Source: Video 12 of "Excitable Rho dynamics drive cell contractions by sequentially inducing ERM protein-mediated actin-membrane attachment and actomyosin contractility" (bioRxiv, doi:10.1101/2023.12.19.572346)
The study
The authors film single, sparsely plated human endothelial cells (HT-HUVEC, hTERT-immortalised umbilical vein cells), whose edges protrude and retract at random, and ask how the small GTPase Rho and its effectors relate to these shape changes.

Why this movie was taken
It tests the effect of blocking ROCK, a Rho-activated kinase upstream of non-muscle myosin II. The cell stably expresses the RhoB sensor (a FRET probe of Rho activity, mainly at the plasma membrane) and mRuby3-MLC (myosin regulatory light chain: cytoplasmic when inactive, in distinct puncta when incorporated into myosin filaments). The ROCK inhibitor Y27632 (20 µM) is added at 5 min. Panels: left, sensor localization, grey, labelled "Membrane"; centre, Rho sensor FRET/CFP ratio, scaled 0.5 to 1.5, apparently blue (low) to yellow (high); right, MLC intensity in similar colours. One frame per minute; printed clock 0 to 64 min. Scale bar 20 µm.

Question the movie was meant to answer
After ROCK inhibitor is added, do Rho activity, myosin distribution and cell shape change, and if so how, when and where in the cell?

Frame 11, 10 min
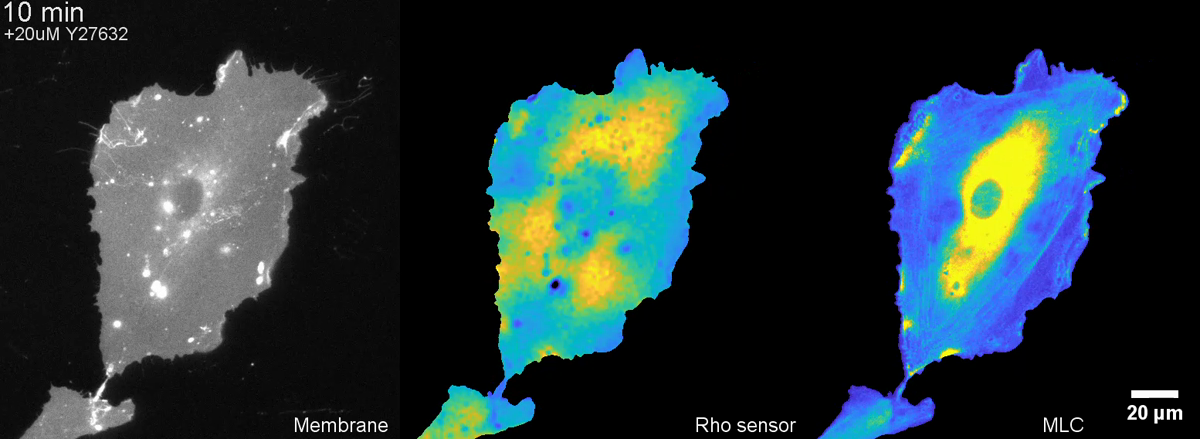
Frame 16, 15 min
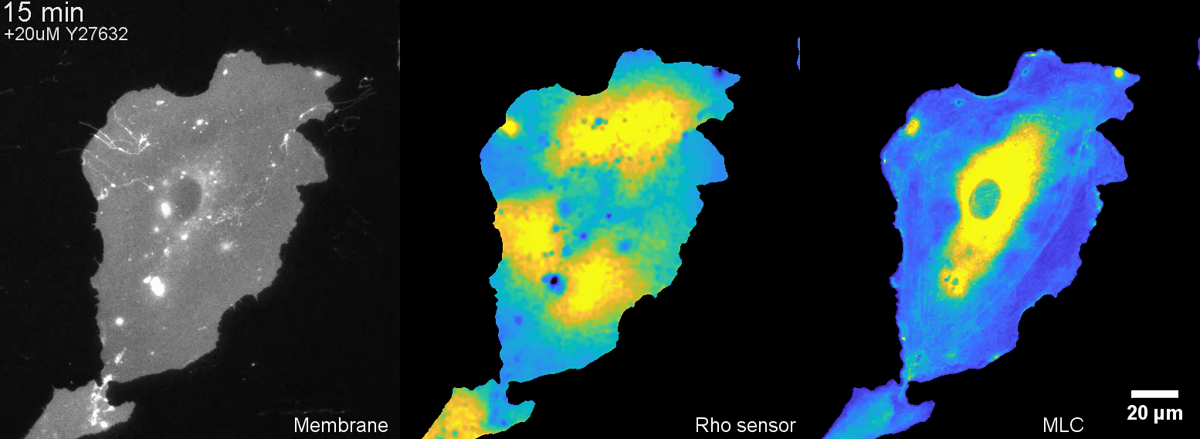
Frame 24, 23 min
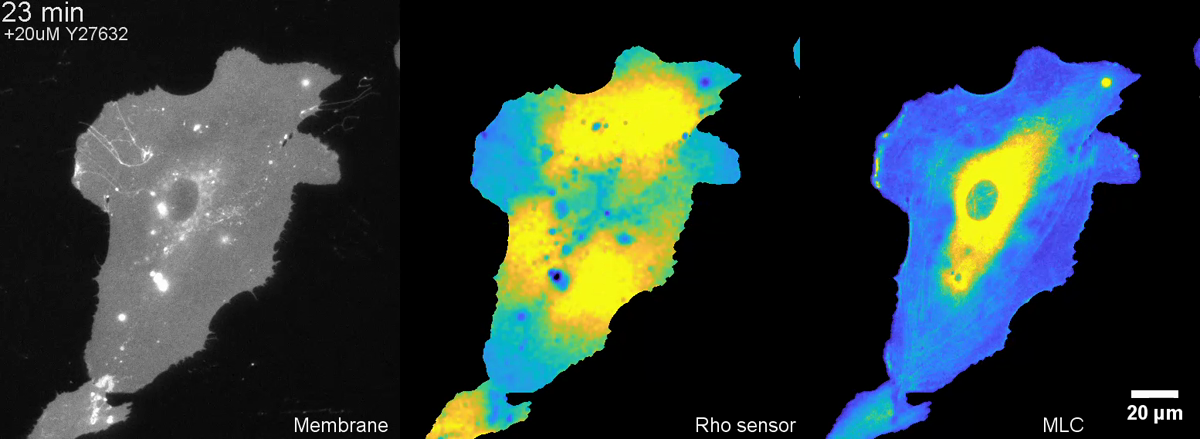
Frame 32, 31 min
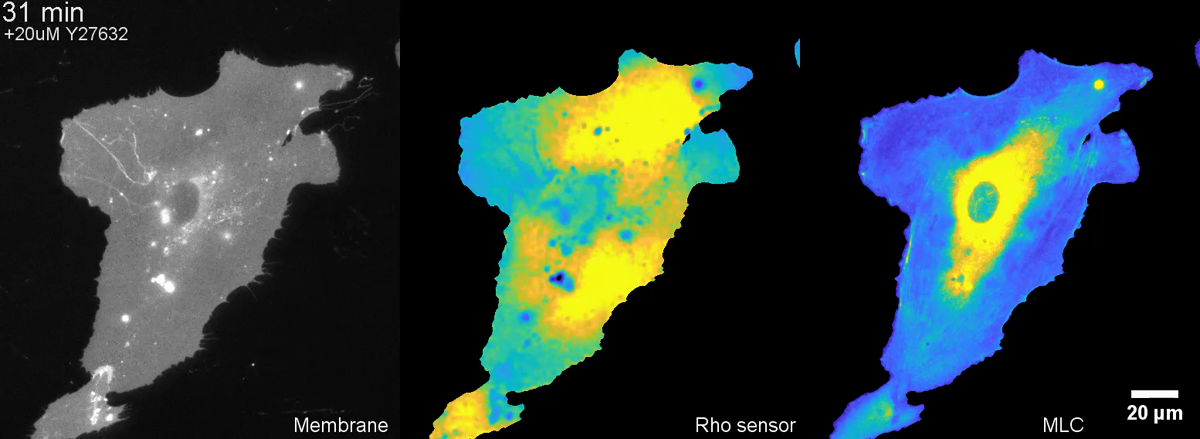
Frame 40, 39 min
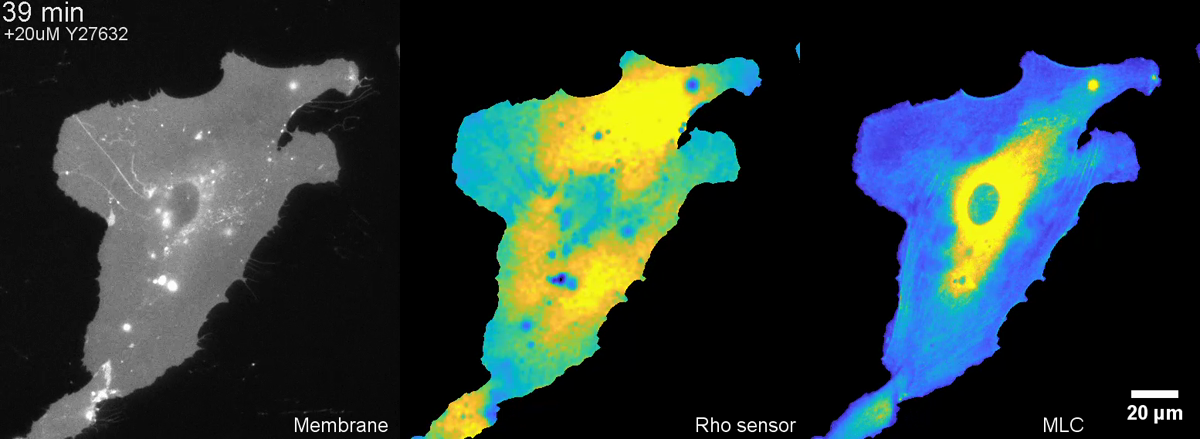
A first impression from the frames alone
The old edge persists as an internal boundary, and the new margin later withdraws toward it. Seen: after the flank bundle fades, a faint straight MLC line stays where it lay, separating a brighter body from a darker, MLC-poor apron, and remains traceable for at least 20 min. The flank then withdraws and nearly stalls by about 40 to 47 min with its edge near that line. Late thin fibres run along much the same direction and place. Inference: an MLC-depleted actin bundle and its adhesions may survive, act as a mechanical stop for retraction, and serve as a template for reloading myosin. The notes report the trace, the withdrawal and the late fibres separately, not that they may share one line.

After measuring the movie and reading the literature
Faded old cell edge drifts inward
In one cell treated with a drug that weakens its contractile cables, the cable along one old edge faded to a faint line that slid slowly inward, and where the line could be followed to the end the later-retreating edge halted about 10 micrometres short of it and gathered its own new cable.

First, the limits. This is one flank of one treated cell. The line is visible when the edge stalls in 1 of 3 bands, actin and adhesions were not imaged, and no second Y27632 movie was found. Cause and mechanism are therefore untested.

Before the drug, the cell's right flank ended in a bright myosin bundle along its edge. After the ROCK inhibitor the edge surged 14-18 um past it and the bundle faded. The first reader saw a faint line left at the old edge, saw the margin later withdraw toward it, and proposed that the old bundle halts the margin and is reloaded with myosin.

I registered frames on substrate debris and followed myosin perpendicular to the bundle. The faint line is real. It separates a more myosin-rich interior from a myosin-poor apron (decoded ratio 1.3-2.0), with early membrane-sensor intensity nearly equal on both sides. In the upper band it can be followed to the end of the movie; in the others it is lost at frames 19 and 30.

It does not stay put. It moves inward in all three bands, at about 0.16 um/min in the upper one, ending some 9 um from where it began. The nucleus shifts 2.8 um the same way, so part may be whole-cell motion. The margin slows at about 40 min, 2-4 um outside the bundle's original place, but in the upper band the line is by then about 10 um inside it and the gap does not close. A contact stop fails there. Adhesions left on the substrate remain possible: the stall is close to the frame-1 edge, although overrun old edges elsewhere are not preferred stopping places (16% within 2 um).

The bright late fibre traces back to the retracting margin, where myosin gathers into a new rim. All lines run nearly parallel, which explains the impression of one shared line. The old line does regain a little myosin late, so limited reloading of the remnant is possible.

One untreated cell (Video 10) shows a myosin-poor apron, lines flowing inward and a bundle gathering at its base; that bundle then stays within about 1 um while the edge protrudes again. Older fibres inside it also drift inward, at 0.02-0.07 um/min depending on method, so the contrast with the drug is modest.

The source paper reports stress-fibre loss, Rho rise and myosin on inward-moving filaments, but no passage or Fig. 4 panel I found follows this line. Inward-flowing, fusing arcs are known, as is arc loss under Y-27632. I judge this a modest new case of known bundle remodelling.

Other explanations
1. Old bundle as contact stop (about 5%). For: the edge stalls 2-4 um from the bundle's original place. Against: in the one band where the line is still visible it is 9.8-11.8 um away. Untested in the other two bands.
2. Adhesions left on the substrate near earlier edge positions hold the margin (about 20%). For: stall at +3.3 to +5.4 um, close to the frame-1 edge (+3.5 to +3.7); spikes and retraction fibres on the margin. Against: over the cell, of pre-drug (frame 5) edge points covered by more than 6 um, only 16% lie within 2 um of the frame-44 edge (30% are 0-4 um inside it, 44% more than 6 um inside). No adhesion marker; not excluded.
3. Old line as template for the bright late bundle (about 5%). Against: that bundle begins at the edge, 11 um from the line at frame 24. Weak reloading of the old line itself is seen in 1 of 3 bands and remains possible.
4. MLC step is partly cell thickness (about 25%, may coexist). Sensor intensity is nearly flat early, but a membrane probe reports volume poorly.
5. Line drift is partly whole-cell translation (about 30% for a share of it). Nucleus 2.8 um against about 9 um for the line.
6. Registration or display artefact (under 3%): debris stable after frame 9.

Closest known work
Nearest opened: PMC4714978 (passages): arcs flow centripetally and fuse into thick bundles; Y27632 makes arcs abnormal or absent. Same: inward-moving parallel bundles. Left as new: only the description, in one cell, of an old edge bundle that stays traceable and drifts after acute ROCK inhibition while a separate rim bundle gathers.
PMC11378911 (opened at passages; journal version of the source): MLC on inward-moving filaments, networks moving radially inward, NM2 accumulating in retraction; does not follow this line.
PMC3718327 (opened at passages; review): Y-27632 rapidly disassembles arcs and ventral stress fibres with loss of mature adhesions.
PMC8391736 (opened at passages): in structured environments invaginated edge arcs form without NM IIA contractility; no acute drug sequence in the passages read.
PMC3646481 (Burnette 2011, arcs in leading-edge advance): could not be opened; from its title possibly closer.
PMC2535565, PMC7415145: search abstracts only.

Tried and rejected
Phase correlation on debris gave large false shifts; replaced by correlation search on three debris patches. One script failed on a library argument. A whole-perimeter 'edge memory' test gave no general return to the old edge. The frame-39 ridge fit (-9.9 deg, scattered) was discarded; frame-49 rim contrast could not be computed. My first version compared drug and control drift with gradient estimates alone; peak positions in Video 10 give a faster control drift, so the contrast was weakened.

